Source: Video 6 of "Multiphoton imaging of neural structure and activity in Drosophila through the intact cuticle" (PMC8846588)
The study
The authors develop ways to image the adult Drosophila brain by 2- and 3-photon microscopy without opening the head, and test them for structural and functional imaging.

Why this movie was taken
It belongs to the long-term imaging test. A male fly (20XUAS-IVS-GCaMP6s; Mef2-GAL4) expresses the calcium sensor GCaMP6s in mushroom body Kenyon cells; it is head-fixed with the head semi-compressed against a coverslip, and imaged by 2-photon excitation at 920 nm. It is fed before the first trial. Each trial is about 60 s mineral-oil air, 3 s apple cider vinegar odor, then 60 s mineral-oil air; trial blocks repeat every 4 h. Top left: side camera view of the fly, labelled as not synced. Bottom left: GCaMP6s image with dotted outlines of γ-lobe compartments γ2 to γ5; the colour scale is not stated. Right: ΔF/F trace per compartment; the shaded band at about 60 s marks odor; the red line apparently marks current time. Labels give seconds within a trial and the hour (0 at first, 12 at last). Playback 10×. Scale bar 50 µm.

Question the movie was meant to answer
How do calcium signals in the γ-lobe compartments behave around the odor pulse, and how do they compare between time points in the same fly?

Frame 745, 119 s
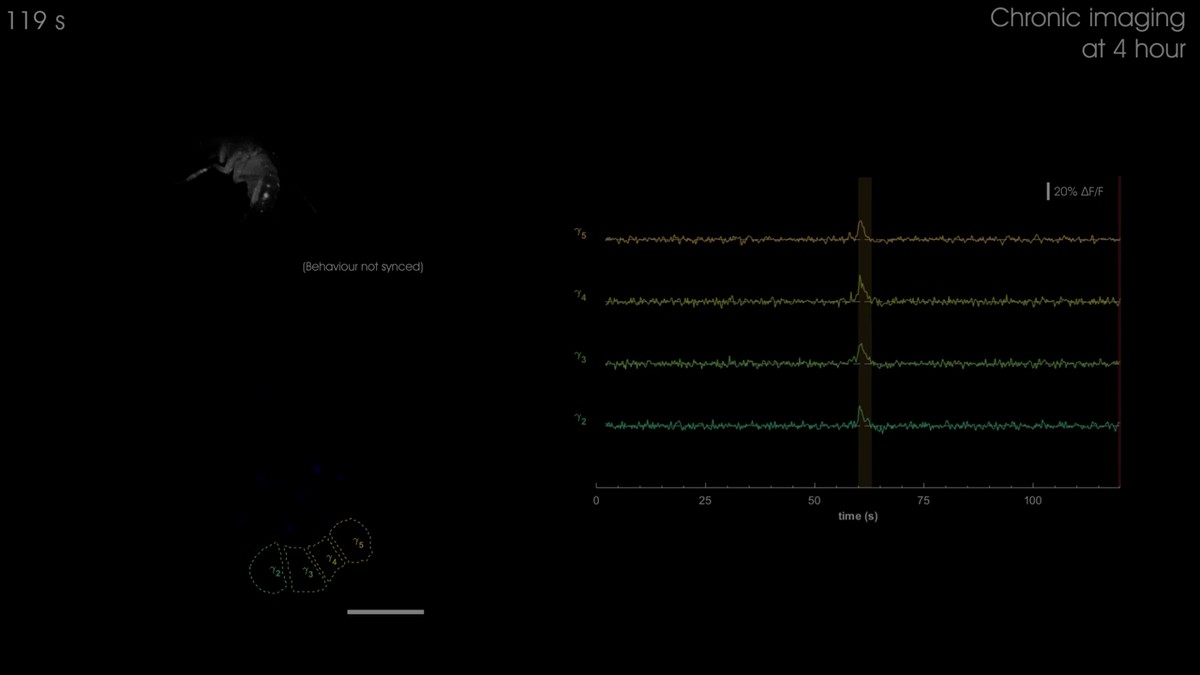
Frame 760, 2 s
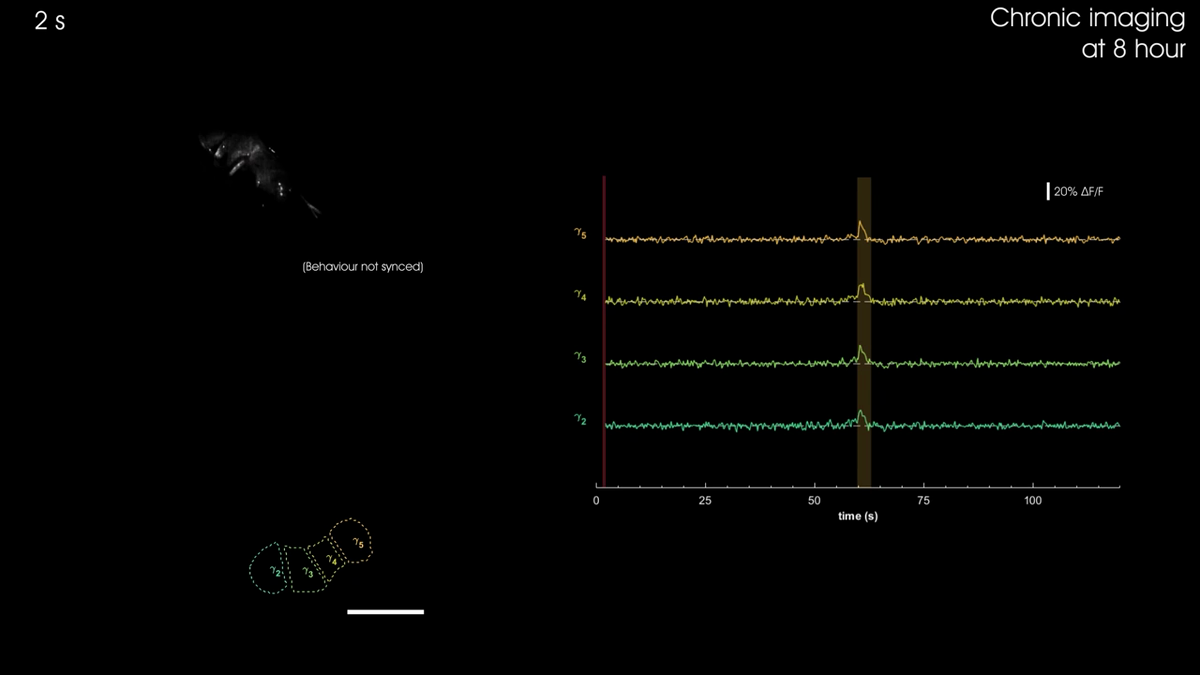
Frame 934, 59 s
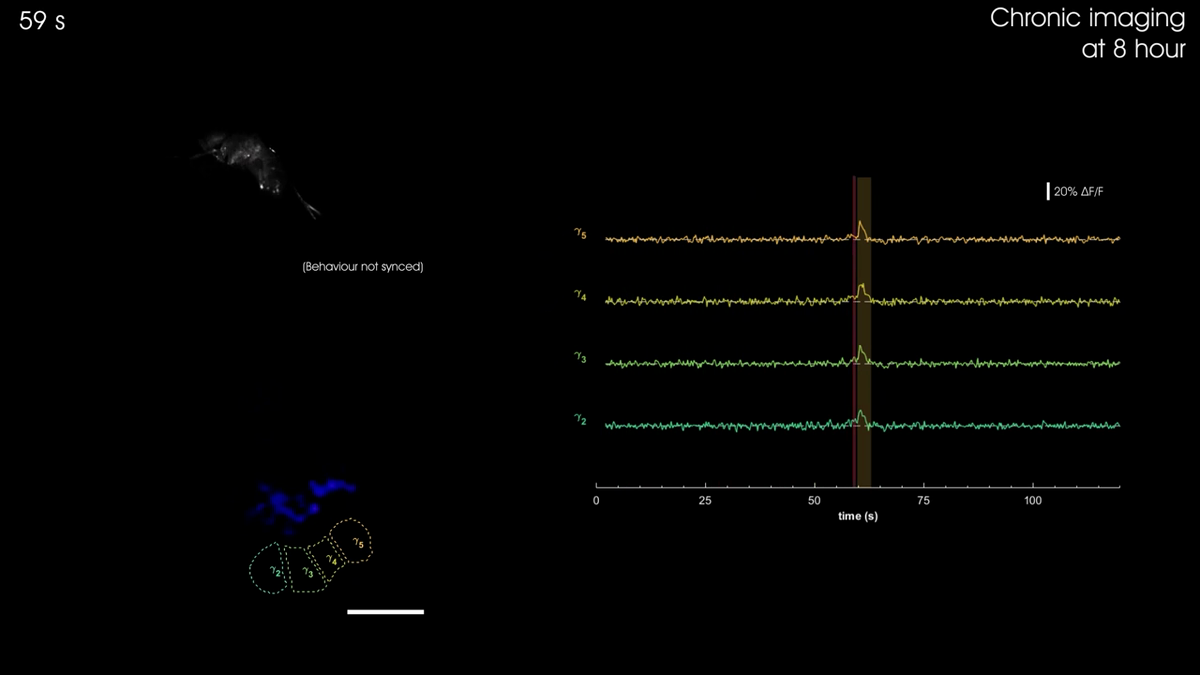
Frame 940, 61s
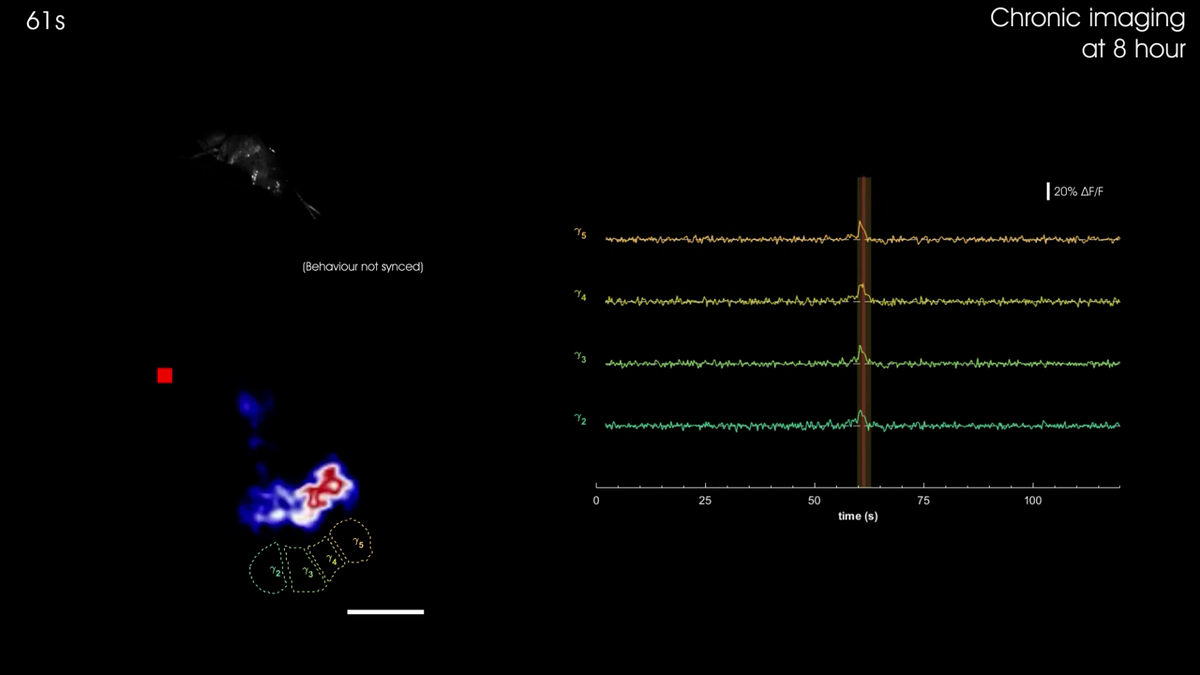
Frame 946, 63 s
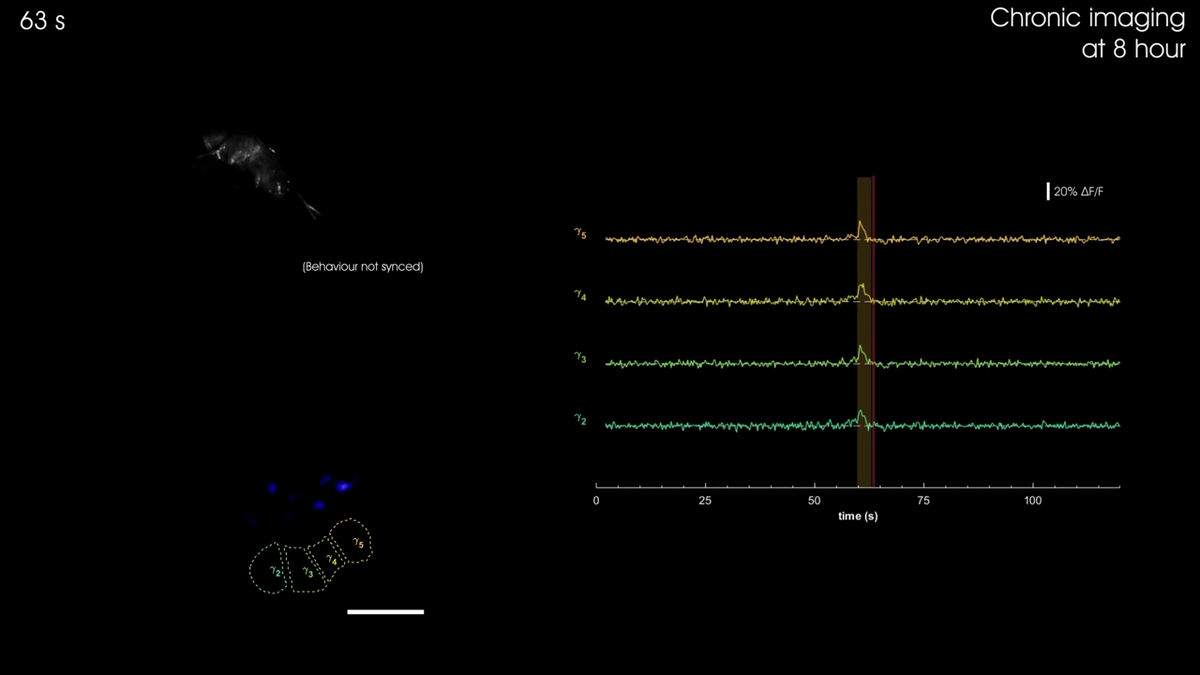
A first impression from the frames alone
Γ Kenyon cell calcium rises in all four compartments before the odor marker, in some trials only. Seen: at 8 h the four traces climb by about 4% over 2–3 s before the marker. At 59 s weak signal already lines most of the lobe, and it grows along the same path into the main response. The 4 h trial shows a weaker version; 0 and 12 h show almost none. Inference: a little vinegar or an airflow change probably reaches the antennae early, or the marker is offset. Because the rise is graded and absent in two trials, a fixed offset fits poorly. Movement or a change of internal state remain possible, and anticipation is unsupported. It matters because it would change how onset latency and response size are read.

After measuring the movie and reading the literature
Mushroom body calcium rises before the odor marker
In two of four odor trials in this movie, plotted calcium in a fly's mushroom body climbs 2 to 3 seconds before the odor marker; the paper's own averages show a similar small shoulder without comment, and its cause (stray odor or air, data processing, or the fly itself) was not tested.

No test of cause could be run: there is no raw fluorescence, odor record, blank-valve or jittered trial here. What follows separates what is seen from what is inferred.

Kenyon cells carry odor signals along the mushroom-body gamma lobe, and this movie follows them in one fly through four vinegar trials over 12 hours. The first reader saw calcium climb before the odor marker at 8 h and faintly at 4 h. That holds in the plotted traces, in 2 of 4 trials. The last 2.7 s before the band average 3.5% above baseline at 8 h (4 of 4 compartments beyond any reference window) and 2.5% at 4 h (3 of 4). At 0 h only g2 is slightly raised, and the mean is negative; at 12 h none passes.

The image backs only the final second. At 8 h the lobe at -0.84 s is brighter than all 100 reference frames, but at -1.95 s it is ordinary; at 4 h the support is marginal. Image and trace are out of step by up to 1 s near odor, and the 8 h band is drawn 0.23 s early, errors too small to make a 2 to 3 s shoulder.

The paper already plots it. Three-fly averages in Figure 7B-E have a shoulder before odor at 4, 8 and 12 h in every compartment, weaker at 0 h. The proposed refutation, that averaging would abolish it, came out the other way. Video 5's traces rise 4.5% before odor, but its image stays dark until -0.4 s and does not track its trace. The passages read never mention the rise.

Cause is open. I lean slightly, at 36%, to a weak early stimulus from the shared odor line; gamma-lobe cells give a plateau to airflow. Against it, odor was measured to peak within 200 ms, and nothing described happens 3 s earlier. A real ramp passed through the centred 4-s baseline should also shrink and leave a dip before it; no dip is measured. Processing is nearly as likely, 33%. The baseline as written does not create the rise, but a skipped window reaching back to -3 s would magnify slow fluctuations there 3.5 to 5.2 times, and the 0 h dip in g4 hints at that. It would not explain a positive average. Movement is less likely but poorly tested. Anticipation has no specific support.

To decide: raw fluorescence, a PID reading over the last 5 s, blank-valve trials and jittered onsets. This is an already plotted, unexplained shoulder that matters to anyone measuring onset or baseline from these data.

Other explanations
1. Baseline processing, about 33%. F0 is a 4-s rolling mean with odor points excluded. If the excluded window reached back to -3 s, slow fluctuations would look 3.5 to 5.2 times larger there than elsewhere (simulation), which would also inflate my null comparison. For: the opposite-sign g4 dip at 0 h (-2.5%, z -4.8); the missing dip before the rise. Against: with the window as described (0 to 3 s) the ratio is only 0.8 to 1.3, a flat signal plus response gives no pre-rise, and an 8% fall gives about 2.4% in the last second and nothing before -2 s; random fluctuations should average to zero in Figure 7. The code was not available.
2. Spontaneous activity, movement or arousal, about 16%. Activity in g1-3 components preceded walking by hundreds of ms in some trials (PMC10168698). Against: in Video 5 ball motion is low before odor (4.8 against 24.3, null median 12.0), but that is one trial whose trace may not match the shown images. Most Figure 6H trials start near rest, a minority are moving. In the main movie body motion before odor is not consistently raised, at 8 h two of three new frames are above the median, and the camera is unsynced.
3. Focus or tissue motion, about 7%. Not measurable here; no calcium-insensitive channel for this experiment.
4. Marker offset, frame averaging or resampling as the whole cause, about 4%. Offsets are 0.2 s (band) and up to 1 s (image against cursor); they cannot make a 2 to 3 s shoulder followed by a separate upstroke.
5. Anticipation of a regularly timed odor, about 4%. No omitted or jittered trials.

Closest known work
PMC8846588 (source, opened by passages and figures): nearest. The pre-odor shoulder is plotted in Figure 7B-E but not described. Left as new: only that it is seen in single trials, variably (2 of 4), and is unexplained.
PMC2603598 (opened by passages): Kenyon cells respond to a deliberate 3-s airflow; gamma lobe weak and plateau-like. Similar shape; nothing precedes the stimulus there.
PMC10168698 (opened by passages): walking-related activity, including gamma Kenyon cell components; g1-3 compartments (dopaminergic) sometimes precede walk by hundreds of ms. Shorter lead, tied to walking, no odor.
PMC13496207 (not opened; abstract opening only): ramping in mouse cortex argued not to be prediction. Caution only.
A search for anticipatory mushroom-body activity gave no matching report.

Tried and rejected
Fixed marker error as the whole cause: rejected; the upstroke stays within about 0.25 s of the band in 4 of 4 trials.
Simple edge effect of the baseline as described: four implementations do not make a 2 to 3 s rise from a flat signal, 0.5%/s drift or bleaching (a trailing window under drift gives a constant offset, not a local rise). A wider exclusion window is not rejected.
Locomotion as trigger: not supported in the one Video 5 trial, not excluded.
Automatic detection of the red odor square in the main movie failed (zero throughout) and was not used. z values are not quoted as significance: null windows overlap and the null may be too narrow if the exclusion window is wider than stated.

